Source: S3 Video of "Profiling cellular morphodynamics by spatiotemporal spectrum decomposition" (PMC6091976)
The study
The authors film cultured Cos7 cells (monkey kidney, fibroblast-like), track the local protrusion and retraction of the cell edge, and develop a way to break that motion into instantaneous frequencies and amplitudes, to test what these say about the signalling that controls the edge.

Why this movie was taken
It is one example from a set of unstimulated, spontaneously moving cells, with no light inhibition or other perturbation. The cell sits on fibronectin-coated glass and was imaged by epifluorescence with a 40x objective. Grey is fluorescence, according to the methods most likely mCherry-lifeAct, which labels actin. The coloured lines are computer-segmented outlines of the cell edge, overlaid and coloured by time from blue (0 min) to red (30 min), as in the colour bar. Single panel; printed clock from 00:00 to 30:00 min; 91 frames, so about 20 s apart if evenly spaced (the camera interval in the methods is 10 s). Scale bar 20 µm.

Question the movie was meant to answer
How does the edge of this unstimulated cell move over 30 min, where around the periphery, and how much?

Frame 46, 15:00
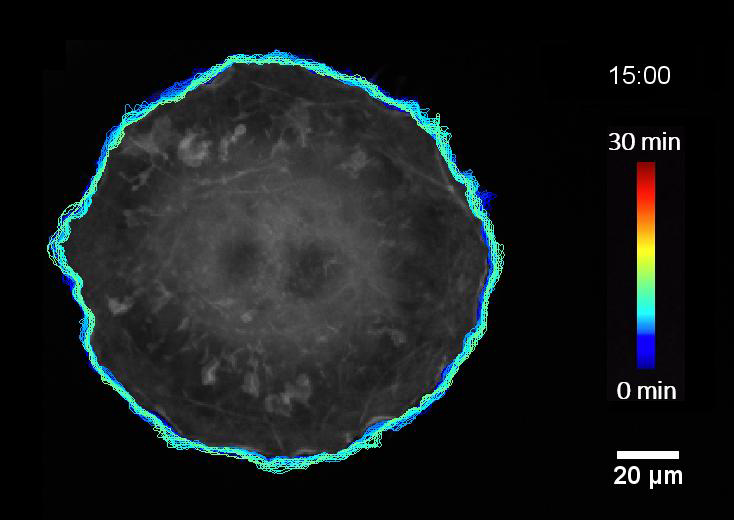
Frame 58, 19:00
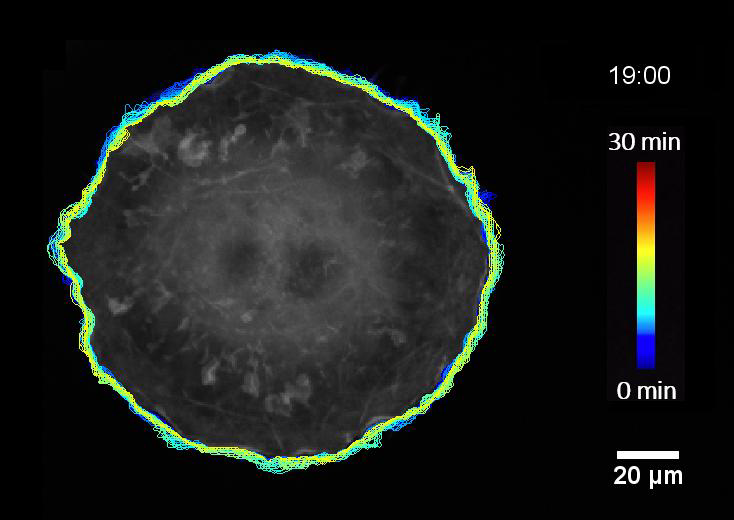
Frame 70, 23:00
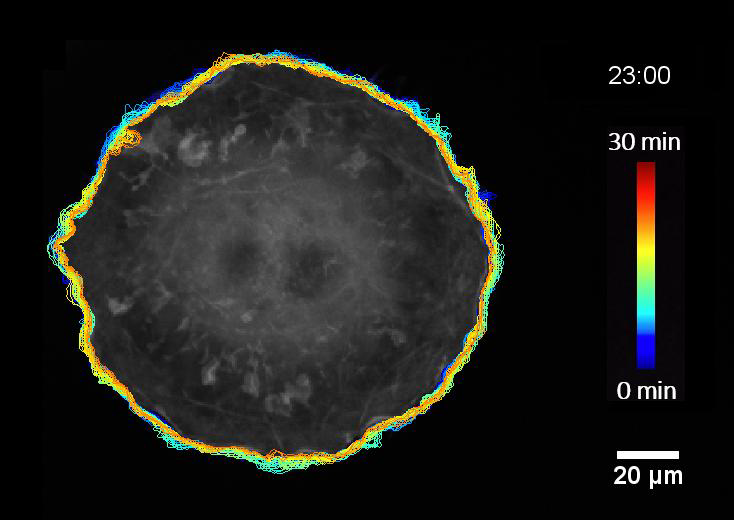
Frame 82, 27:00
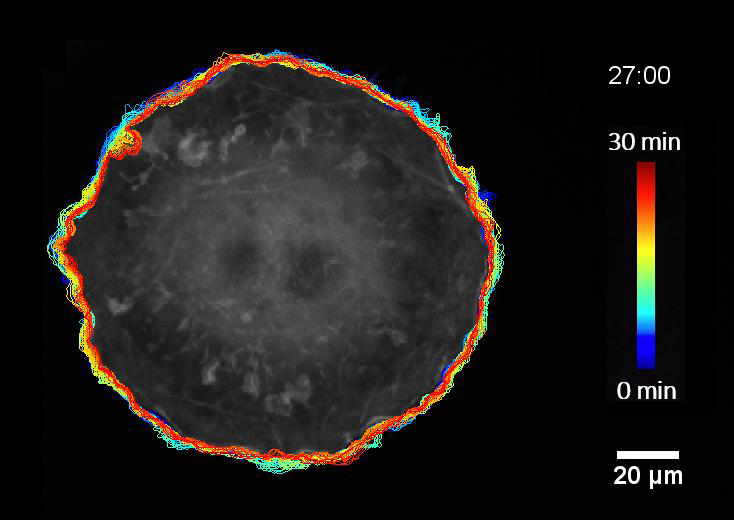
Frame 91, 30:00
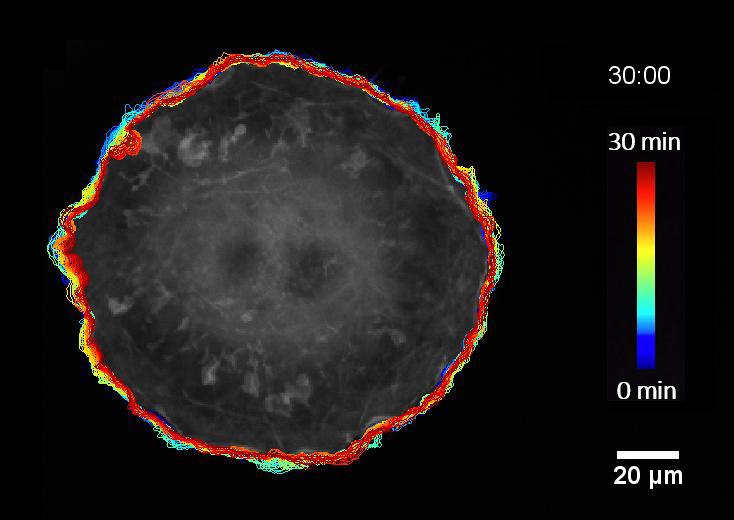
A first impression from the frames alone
A deep, rounded, narrow-mouthed pocket opens in the lamella and then refills. Seen: from about 18:20 the edge here leaves its 2-5 µm range and cuts inward in nested, nearly circular contours to about 10 µm at 25:00. Both flanks hold, and the floor then advances again. The latest contours have a wide floor behind a tighter mouth, unlike the shallow scallops elsewhere. The first frame shows a bright patch with dark gaps beside this site, so the lamella may already have been thin or poor in actin there. Inference: local adhesion release under myosin pull is the simplest cause. The round outline would also fit a hole-like opening of thin lamella, resisted by line tension or an actin rim and then closed by new lamellipodia, as described for transcellular apertures in other cells.

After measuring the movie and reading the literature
Cell rim opens a notch, then refills
In one quiet Cos7 cell, one stretch of the rim opens a notch about 7-8 µm deep and up to 61 µm² in area and mostly refills it within about ten minutes; local retraction followed by new protrusion is the simplest, untested, explanation.

What cannot be tested comes first: no adhesion, myosin or membrane marker was recorded, and coloured sectors hide the outer 6 µm of the cell in the live-actin video. The cause is therefore open, and everything below rests on one event in one cell.

That cell's rim really does lose a bite and grow most of it back. S3 cannot show this directly, since its grey picture is the first frame repeated while only outlines change; the bright patch said to mark the site is eighteen minutes older than the event. S5 shows the same cell with live actin, and Fig 2a shows it unpainted.

At the upper left the rim dents at 18.0-18.3 min, deepens to 3.5-4.6 µm, nearly refills at 20.5-20.8 min and opens again at 21.0 min. It stays 6.3-7.7 µm deep and reaches 61 µm² by 26.7 min, then falls to 1.8 µm by 28.0 min. Elsewhere on this rim notches reach 6.4 µm but no more than 35 µm², so size and duration, more than depth, set this one apart. Actin signal inside is close to background, and the unpainted image at 24 min shows a black notch. A membrane sheet without actin cannot be ruled out.

The described shape fails in part. The mature mouth is 10-12 µm, as wide as the body, and the floor has two lobes with a cusp. A narrow neck exists only around 21-22 min.

The simplest account is retraction between two nearly still corners, then re-advance at about 3.4 µm/min. The corners and cusp fit, and an actin node lies behind the site, but adhesion and myosin are inferred. None of four other cells, viewed as stills only, shows the whole sequence; S6 begins with rounded recesses that later fill.

A hidden hole breaking through is weaker. In its favour, a void appears up to 4.7 µm inside the previous outline in one frame, and the segmentation fills small interior holes. Against it, no enclosed stage is seen, the notch was open a minute earlier, and one-frame steps of that size occur elsewhere on the rim.

The paper shows the notch in Fig 2a without comment in the passages read. The nearest paper I opened concerns endothelial tunnels under RhoA inhibition, resealed by lamellipodia-like extensions. What remains is a single, clear example at a free edge in an untreated cell, probably ordinary retraction and re-protrusion.

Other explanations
1. A hole or slit opens just inside the rim and breaks through (about 15%). For: after near-refilling, a void up to 4.7 µm inside the previous outline appears within one 10 s frame, with a 3 µm mouth; the segmentation fills small interior holes, so an enclosed hole would be hidden. Against: 0 frames show an enclosed hole; the notch was already open to the outside at 19.0-20.3 min; the 4.7 µm step is below the 95th percentile (5.3 µm) of the largest retraction steps elsewhere on the rim in the frame pairs sampled; a thin bridge plus hole-filling would give the same step; lower-left dark gaps kept a signal of at least 25 and did not open in the frames checked. Sector paint hides the outer ~6 µm, so the deciding test cannot be run.
2. A thin, actin-poor membrane sheet stays across the notch (about 10%). LifeAct cannot exclude it; the small residual is in its favour, but the same level outside the edge at frame 110 points to glare.
3. Debris or a neighbour shapes the notch (about 3%). None is seen in fluorescence; no transmitted light.
4. Segmentation error alone (about 2%). Excluded for the mature notch by Fig 2a, not for the flicker at 19.7-21.0 min.
Drift and bleaching: centroid moves by 5 px (1.6 µm) or less; interior brightness does not fall (59 to 67-76). Focus was not measured.

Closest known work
PMC5490010 (opened in passages) is the nearest I opened: transient endothelial transcellular tunnels up to ~10 µm radius, with an actomyosin cable, closed by lamellipodia-like extensions. Same: void of similar size that opens and refills. Differs: enclosed holes under RhoA inhibition; here a notch at the free edge of an unstimulated Cos7 cell, with no enclosed stage seen and no cable visible under the paint.
PMC8185649 (opened in passages): WAVE complex at closing tunnels in HUVECs given Y27632. Enclosed, drug-induced.
PMC4320108 (opened in passages): a gap between endothelial cells opens as cortical fibres recoil and is filled by local lamellipodia after thrombin. Same order of events, but between cells.
PMC12527913 (opened in passages): curvature-dependent closure of epithelial gaps; multicellular.
PMC4167701 (not opened, abstract only): local lamellipodial advance and retraction cycles beside filopodial adhesions in fibroblasts; a lead for the ordinary mechanism.
Left as new: only this one example in an untreated Cos7 cell. Seven searches cannot establish that it is unreported.

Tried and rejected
S3's grey channel as evidence: frozen. First S5 mask failed at frame 41 and was rebuilt. Narrow mouth at full size and a circular floor: not supported. The one-frame step as proof of a hole: steps as large occur elsewhere. Lower-left dark gaps as open holes: they keep at least 25 grey levels. Depth alone as an outlier: the margin over the rest of the rim is small (7.7 against 6.4 µm). The S6 recesses as a repeat: their opening is not in the movie.

